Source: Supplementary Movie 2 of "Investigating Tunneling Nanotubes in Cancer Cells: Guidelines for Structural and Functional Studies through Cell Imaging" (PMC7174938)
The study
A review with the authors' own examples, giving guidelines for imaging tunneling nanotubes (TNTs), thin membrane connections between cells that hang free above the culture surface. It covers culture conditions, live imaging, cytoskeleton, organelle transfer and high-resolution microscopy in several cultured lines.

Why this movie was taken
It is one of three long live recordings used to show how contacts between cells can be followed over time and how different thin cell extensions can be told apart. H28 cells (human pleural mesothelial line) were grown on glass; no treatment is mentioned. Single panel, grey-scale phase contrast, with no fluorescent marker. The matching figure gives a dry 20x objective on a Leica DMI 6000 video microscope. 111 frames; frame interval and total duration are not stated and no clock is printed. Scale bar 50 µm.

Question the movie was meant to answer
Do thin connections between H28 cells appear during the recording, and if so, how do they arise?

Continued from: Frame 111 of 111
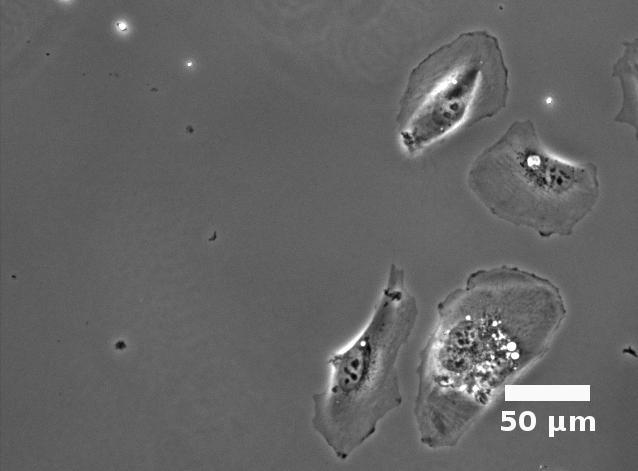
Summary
These H28 cells crawl by extending ruffled fronts and retracting their rears, probably through actin assembly and myosin contraction, so contacts form and break as they move. The first pair, touching at frame 1, drew out a beaded strand of about 15–25 µm that had parted by frame 15; its stub, tethered by a faint fibre to the right-hand cell, was dragged over the glass until that cell's rear let go at frames 36–37. The elongated cell, stretched between two fronts, became a cord over 100 µm long by frame 22. Its rear released by frame 47, and by frame 54 the cord had shortened back into its body. Two cells that drifted in as a rounded doublet by frame 29 spread, and their processes parted at frame 49. The left-hand cell reached the giant cell by frame 29, and the elongated cell reached the left-hand cell by frame 68. The left-hand and giant cells then separated, drawing out a thread of about 15 µm by frame 83 and 40–45 µm by frame 89. It dimmed by about half by frame 91, swung sideways by 3–4 µm near the giant cell by frame 94, and then stayed as a faint line fixed on the glass until frame 106. The elongated and left-hand cells parted by frame 94, the right-hand and doublet cells by frame 103. At frame 111 no bridge joined the five spread cells.

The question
The movie answers this partly. Thin connections did appear, and every one resolved arose when touching cells moved apart: a short strand between the first pair (frames 8–15), a single-frame thread of about 25 µm between the doublet cells (frame 49), and a longer thread between the left-hand and giant cells (frames 82–91). Contact clearly came first. A hair-faint strand may also have joined the elongated and left-hand cells (frames 95–97). I saw no protrusion build a thin bridge to a neighbour; the elongated cell's cord was its own process (frames 15–54). The right-hand and doublet cells parted without a thread (frames 98–103), so parting alone is not sufficient. Whether any connection was a tunneling nanotube is unanswered: nanotubes are defined as non-adherent (PMC3302868), and phase contrast at 20x cannot show suspension, open ends or transfer. The long thread's later fixed trace favours a retraction fibre or a thread that collapsed onto the glass. The first pair's strand could instead be a division bridge, because H28 sister cells in the study's division movie draw out a similar beaded thread; that movie is the useful control for this ambiguity.

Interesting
First, the elongated cell's ruffles faded where it met the left-hand cell but persisted at free edges (frames 68–77), and the neighbour retracted. This suggests local contact inhibition of locomotion; I am fairly confident of the pattern, not the mechanism. If these are NCI-H28 cells, they lack the β-catenin gene (PMC4218765), which might also explain why no contact here held. A Rac biosensor with Eph receptor knockdown, and β-catenin re-expression, would test these.

Second, a thickening with small ruffles travelled about 45 µm along that cell's cord by frame 29, and its edge kept a steady pace of about 4 µm per frame until frame 47, as the rear released. It may be an actin wave that carries cytoplasm and helps one front win. Confidence is low to moderate, from one cell. LifeAct imaging, with Arp2/3 inhibition or laser cutting of the rear, would test this.

Third, cells seem to collect debris. The giant cell, apparently with two nuclei, drew dark clumps to its nuclei by frame 61, and refractile vesicles were conspicuous by frame 68 and spread by frame 103. A fragment that landed on the left-hand cell at frames 31–32 waited at its margin until about frame 41 and lay beside its nucleus by frame 56. Uptake into lysosomes is possible, as is transport on the cell surface; confidence is moderate for the movement and low for uptake. LysoTracker, labelled particles and a surface-quenching dye would separate these.

